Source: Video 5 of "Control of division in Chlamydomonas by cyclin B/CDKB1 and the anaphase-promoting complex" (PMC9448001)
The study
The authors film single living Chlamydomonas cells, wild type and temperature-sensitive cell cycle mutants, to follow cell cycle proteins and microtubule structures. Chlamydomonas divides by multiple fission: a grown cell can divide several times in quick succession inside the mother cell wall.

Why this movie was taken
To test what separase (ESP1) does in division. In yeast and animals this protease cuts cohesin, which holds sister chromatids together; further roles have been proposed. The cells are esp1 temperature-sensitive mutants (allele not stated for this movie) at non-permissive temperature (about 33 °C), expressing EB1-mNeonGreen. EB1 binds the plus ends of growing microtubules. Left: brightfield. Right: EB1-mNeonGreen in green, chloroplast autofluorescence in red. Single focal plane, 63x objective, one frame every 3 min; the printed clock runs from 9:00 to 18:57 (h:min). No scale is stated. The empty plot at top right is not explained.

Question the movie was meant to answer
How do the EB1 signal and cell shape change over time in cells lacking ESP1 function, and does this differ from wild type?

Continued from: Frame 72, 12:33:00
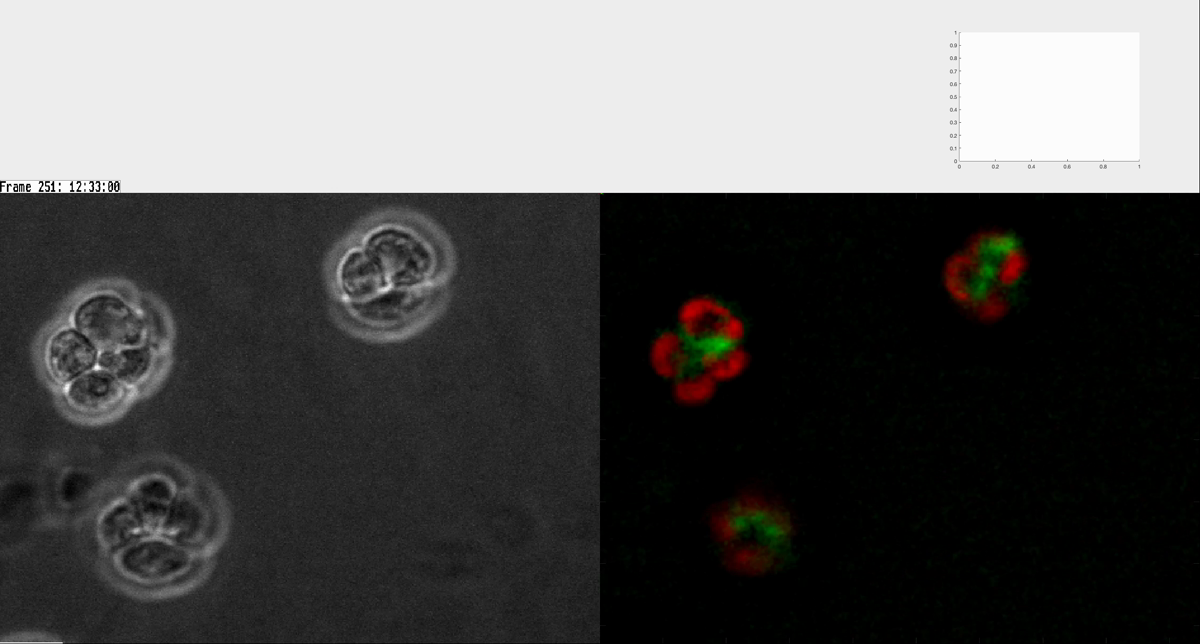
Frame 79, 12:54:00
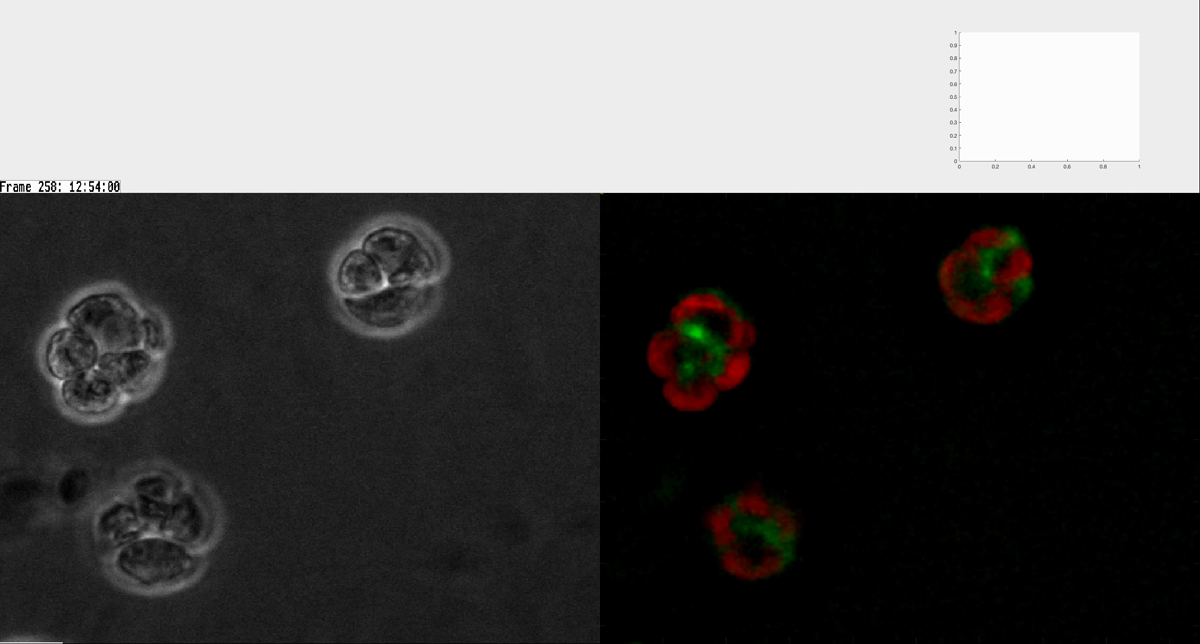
The left cell still reorganises its growing microtubules strongly, but it does not clearly enter a third division. The EB1 streak seen between its lobes softens by 12:39. EB1 then rebuilds into a sharp, bright bar along the inner edge of the largest lobe, where its chloroplast cup opens, from 12:42 to 12:51, and shrinks to a smaller focus by 12:54. That could be a third spindle or furrow array, about an hour after the second mitosis-like state, or a basal-body-linked interphase array. The lobe's chloroplast stays a single arc with no cleft across it, and the EB1-poor space inside the cup stays empty of signal, so an interphase or pre-mitotic array fits better. The small body cut off beside it becomes clearly separate, with its own outline at 12:51.

The upper and lowest cells keep their lobes and EB1 on the inner sides, with no clear spindle-like patch, which fits stopped cycling.

The gap around the lobes narrows and widens as focus shifts, so it gives no evidence that the mother wall is loosening.

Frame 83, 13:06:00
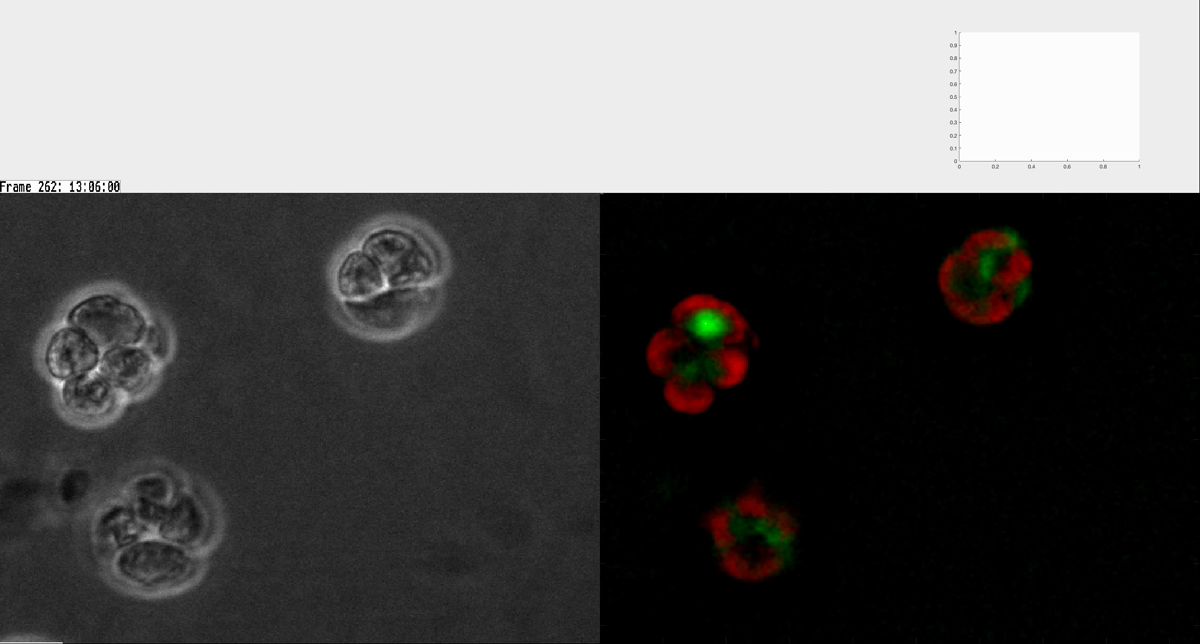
The left cell now enters what is probably a third mitosis, confined to its largest lobe, so it keeps cycling without ESP1 function. The EB1 focus at the mouth of that lobe's chloroplast cup weakens and spreads along the inner edge by 12:57. EB1 then moves into the cup as a broad mass at 13:00, and by 13:03 to 13:06 it is a bright, compact, rounded patch filling space that had been EB1-poor. That space probably held the nucleus, so a spindle seems to be forming there, though its poles are not resolved. The bar at 12:42 to 12:51 was therefore probably a pre-mitotic, basal-body-linked array.

This comes about 80 minutes after the second mitosis-like state, more than twice this cell's earlier interval and longer than the 51 minutes between second and third rounds in the study's wild-type cell. There, four matched spindles fill the four daughters in one frame; here the other lobes keep only dim EB1. This fits one lobe having kept most unseparated DNA, but asynchrony or out-of-focus spindles remain possible.

The upper and lowest cells show no comparable change.

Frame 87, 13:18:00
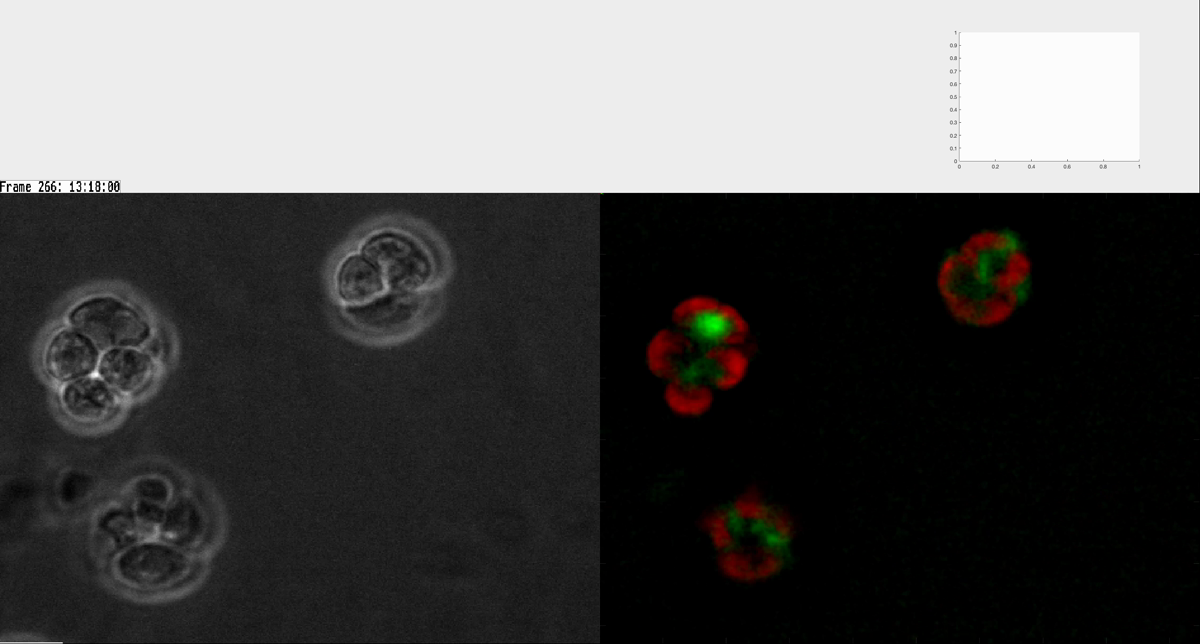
The left cell holds its third mitosis-like state longer than before, then may begin to cleave its largest lobe. EB1 stays bright inside that lobe from 13:03, broadens slightly by 13:12 to 13:15, and remains a compact mass at 13:18. That is at least 15 minutes, against about 3 minutes in each cell's first round and 6 to 9 in the second. The study's wild-type cell shows its spindles in one frame in all three rounds, so this lengthening is probably part of the mutant defect. The spindle may be slower to disassemble when it carries more unseparated chromosomes, but one lobe cannot establish this. It is far shorter than in the study's anaphase-promoting-complex mutants, whose spindles stay for over an hour, so this is a delay and not that kind of arrest.

At 13:18 a thin line enters the lobe from its inner edge in brightfield, which would fit a new furrow starting beside the EB1 mass. EB1 has not yet drawn out into a band, so this cut is tentative. The neighbouring lobes still show only dim EB1 and no spindle-like patch.

The upper and lowest cells keep EB1 in weak streaks and clusters between their lobes, with no sign of a new mitosis.

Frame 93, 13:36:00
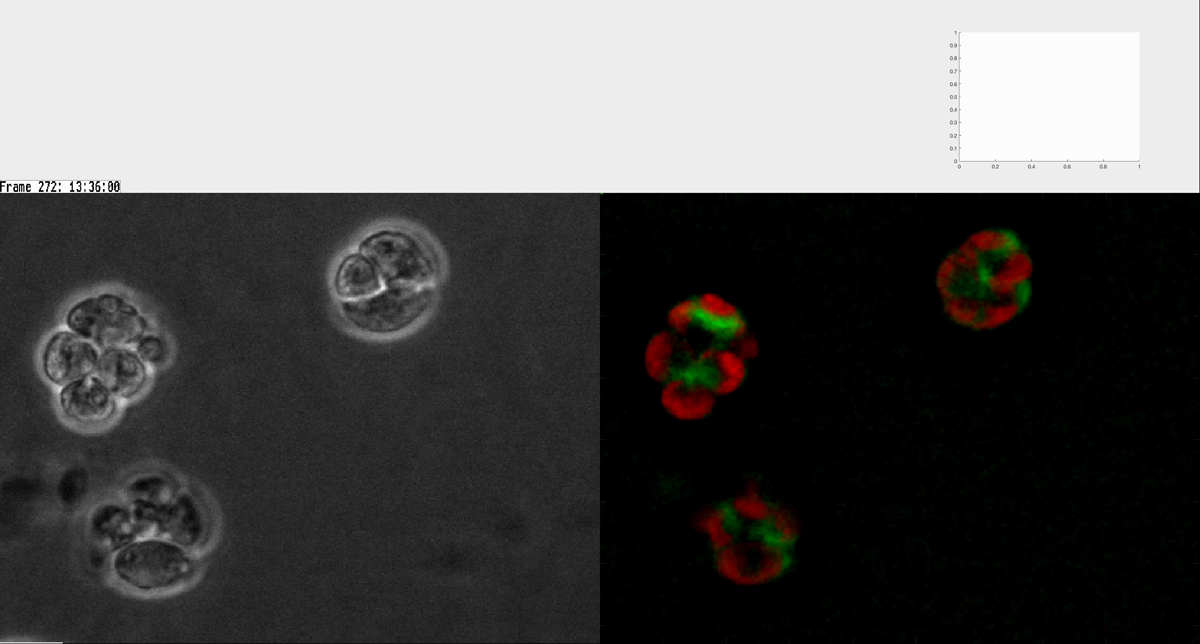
The left cell ends its third mitosis-like state abruptly, so even this longer one, about 15 to 18 minutes, gives way without a permanent arrest. The compact EB1 mass breaks up between 13:18 and 13:21 into a dimmer fan reaching the lobe's inner edge. By 13:24 to 13:27 EB1 is a broad band across the lobe, and from 13:33 it sharpens into a bright oblique bar beneath the chloroplast. The spindle was probably taken apart quickly and microtubule growth redirected to a furrow, although a rebuilt basal-body-linked array, like the bar before this mitosis, could look similar.

The lobe's outline becomes irregular and a small body stands out at its side, which fits renewed cleavage, but that body may partly be the earlier small lobe coming into focus. A clean, even cut is not seen. EB1 also strengthens moderately between the lower lobes without forming a spindle-like patch.

The upper and lowest cells still show no new mitosis.

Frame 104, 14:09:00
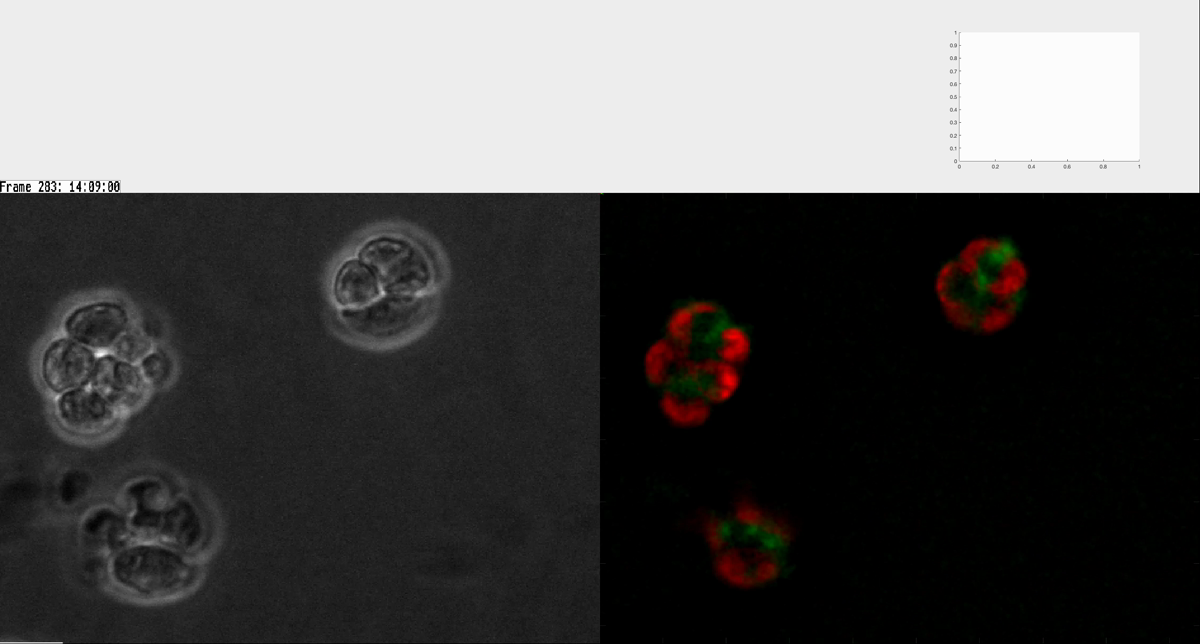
The left cell finishes what looks like a third cleavage, splitting its largest lobe, so the long mitosis-like state did not block cytokinesis without ESP1. EB1 contracts from the oblique bar to a bright focus at one side of the lobe by 13:42, then drops sharply to diffuse signal at 13:45 as the chloroplast separates into two pieces; a short streak between the pieces returns at 13:51. By 13:54 to 13:57 each piece has its own outline, and at 14:09 brightfield shows a rounded lobe beside a smaller one, apart from the small body at the margin. This supports a furrow array over a rebuilt interphase array at 13:33 to 13:36. Microtubule growth probably falls once the cut is through.

The larger product encloses a round EB1-poor space, clear at 13:57 to 14:03, perhaps a re-formed nucleus. Whether the smaller one holds DNA is unknown. The lower lobes show no spindle-like patch.

The upper cell keeps a modest EB1 patch at one lobe's outer margin, probably a basal-body-linked array. Neither it nor the lowest cell divides again.

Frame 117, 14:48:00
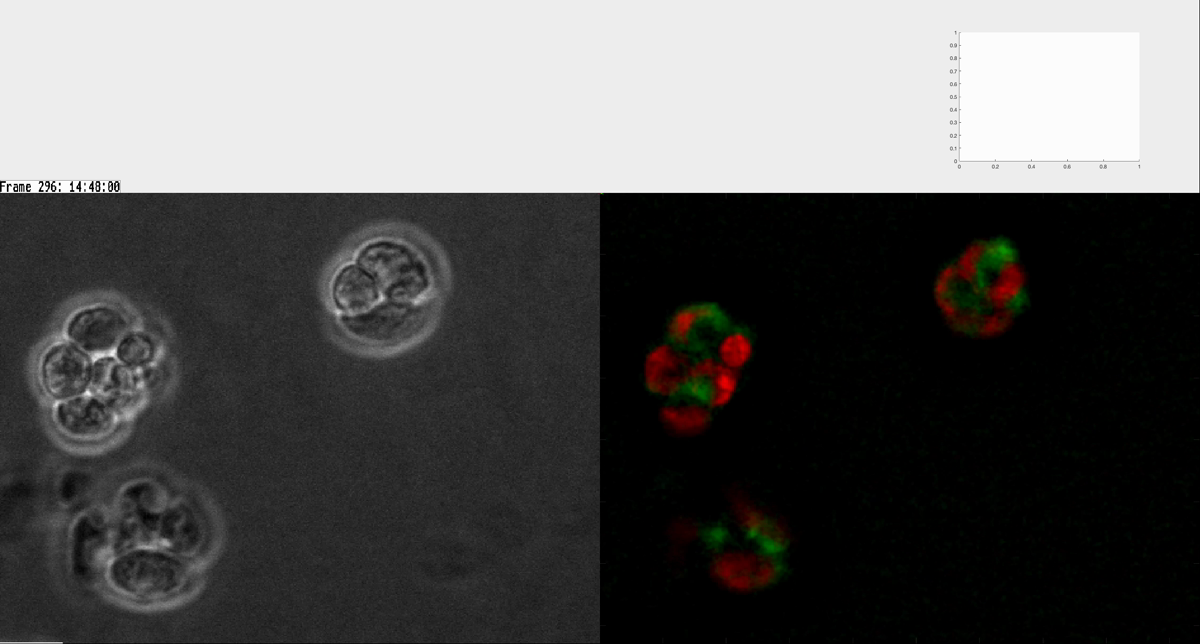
All three cells stay cleaved, and none shows a new spindle-like mass or furrow. Growing microtubules keep local arrays: along the edge of the left cell's upper lobe and between its lower lobes, and at one lobe's outer margin in the upper cell. These are probably basal-body-linked interphase arrays. EB1 looks brighter from about 14:24 in every cell, but the empty background brightens equally, so this is imaging and not renewed growth.

The lowest cell's cluster begins to open. From about 14:27 one small lobe swings away from the others and lies along the side of the large lobe by 14:45, its chloroplast moving with it, while EB1 resolves into separate foci between the lobes. The daughters are therefore probably fully cut apart, and the mother wall no longer holds them tightly.

The small product of the left cell's third cleavage stands out as a round body, filled with chloroplast signal and showing little EB1. This fits an unequal cut that gave it little cytoplasm and perhaps no nucleus, but DNA remains unseen. No lobe has left its cluster.

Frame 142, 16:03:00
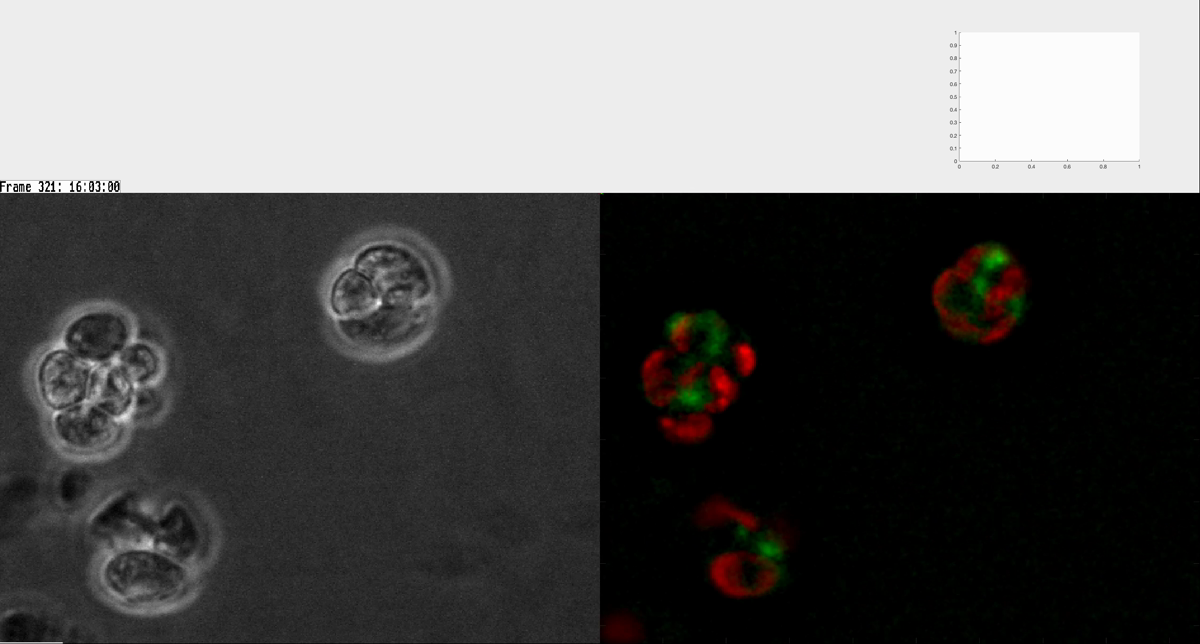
The lowest cell probably releases one daughter. The lobe that had swung outward is still beside the large lobe at 14:54 and gone at 14:57; in that same frame a dark body with chloroplast signal appears about one cell length away, where nothing lay before, and stays there. One EB1 focus disappears with it. The lobe was therefore probably expelled or slipped out through an opened mother wall, though the move itself falls between frames and no flagella or swimming are seen. Three lobes remain.

All three cells have probably left the division programme: over these 75 minutes no spindle-like mass or new furrow appears, and the left cell is now about 165 minutes past its third mitosis-like state. That makes interphase arrays the better reading of the persistent EB1 around the left cell's upper lobe, between its lower lobes and at the upper cell's outer margin. EB1 brightness rises and falls together with the empty background, so it reports imaging, not regulation.

The left cell's upper lobe again encloses a round EB1-poor space, consistent with an interphase nucleus. Its small sister shows a chloroplast crescent from about 15:24, so my description of it as filled with chloroplast was partly a focal-plane effect; it may contain more cytoplasm than I suggested.

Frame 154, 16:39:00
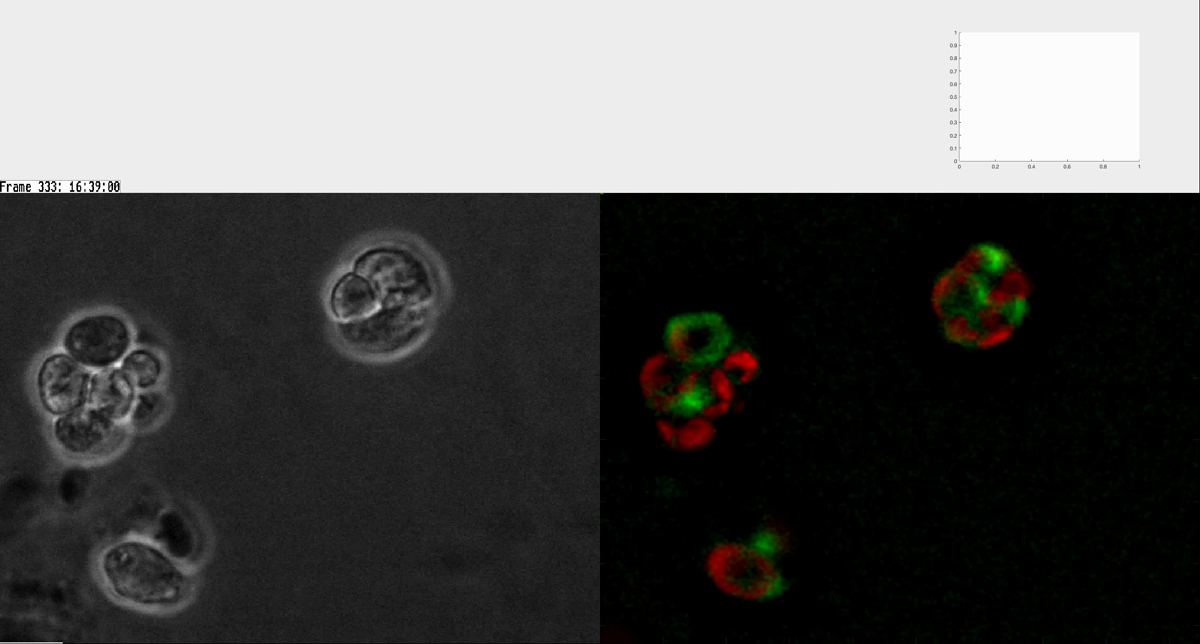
The lowest cell probably releases a second daughter, while none of the three cells shows a new spindle-like mass or furrow. The lobe's chloroplast is still bright at 16:12 and gone at 16:15. In that frame a second body with chloroplast signal appears beside the earlier released one, then fades by 16:21, probably by drifting out of focus. This repeats the earlier event, so loss through an opened mother wall is a better reading than lysis or rotation in place. The released bodies do not swim away within the frames seen, and the first leaves view by 16:39. The large lobe tilts, leaving one dark neighbour beside it.

The remaining lobes keep EB1 at their junction and along the large lobe's edge, so microtubules still grow there. In the left cell, EB1 outlines the upper lobe's EB1-poor space as a nearly complete ring, consistent with cytoplasm around an interphase nucleus or a vacuole. About 200 minutes after its third mitosis-like state, this lobe still has not re-entered division. The upper cell keeps its arrays. No lobe is seen to leave the left or upper cell.

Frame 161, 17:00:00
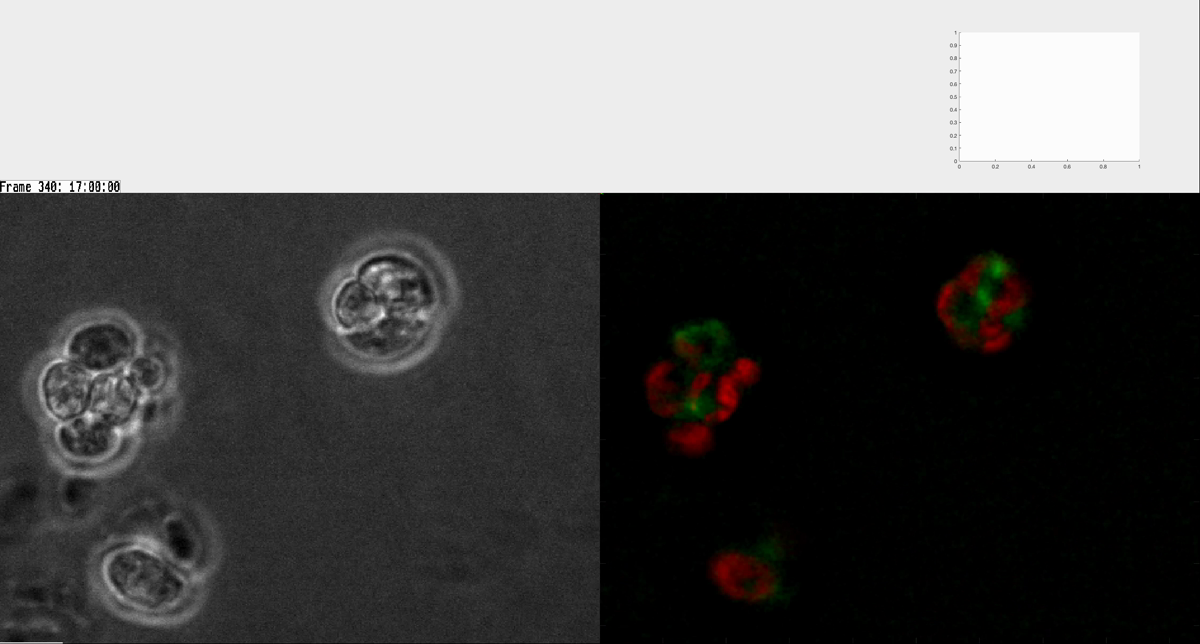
All three cells stay out of division, with no new spindle-like mass or furrow. The left cell's large upper lobe has now gone about 220 minutes since its third mitosis-like state without re-entering mitosis, which strengthens the view that cycling has ended rather than paused between rounds.

EB1 looks dimmer in all three cells by 17:00, but the empty background has dimmed by a similar factor, about half, so in the left and upper cells this reflects imaging and not a fall in microtubule growth. The arrays keep their places. EB1 still surrounds the left cell's EB1-poor space and remains between its lower lobes. In the upper cell it runs inward from the outer margin between chloroplast lobes, as before.

In the lowest cell, the junction EB1 fades more than the imaging change explains, and its brightfield outline shifts too, so focus probably adds to the loss. The large lobe keeps its chloroplast. Its dark neighbour shows only a weak autofluorescent haze, so it probably lies mostly outside the focal plane.

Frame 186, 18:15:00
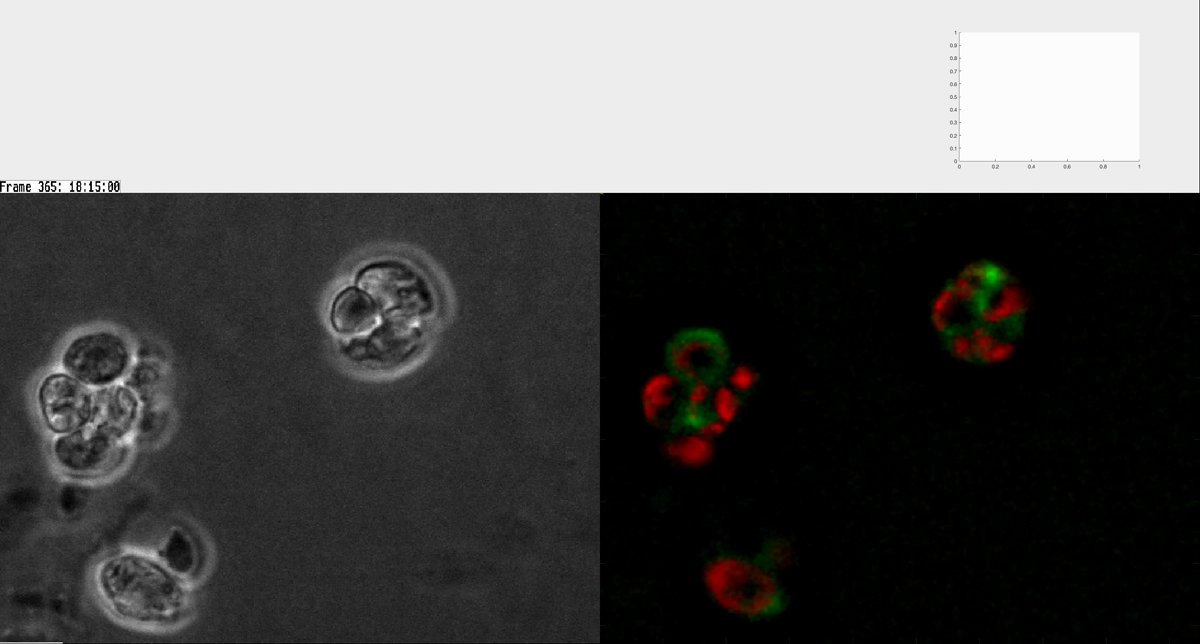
All three cells stay out of division, with no spindle-like mass or new furrow. The left cell's upper lobe is now almost five hours past its third mitosis-like state, so these cells have probably settled into an interphase-like state, and no lobe leaves its cluster during this stretch.

Growing microtubules persist at their established sites: around that upper lobe, between the lower lobes, and inward from the upper cell's outer margin. EB1 brightness swings repeatedly in all cells, but the empty background swings with it, and relative to that background the left and upper cells change little. Microtubule growth is probably steady. The lowest cell's junction EB1 is visible again at 17:12 and 18:03, so that lobe pair still grows microtubules.

In the left cell's upper lobe, weak chloroplast signal borders the EB1-poor space inside the EB1 ring. The ring may thus be a cortical array outside the chloroplast, and the space could be a pyrenoid or vacuole, which weakens my nuclear reading.

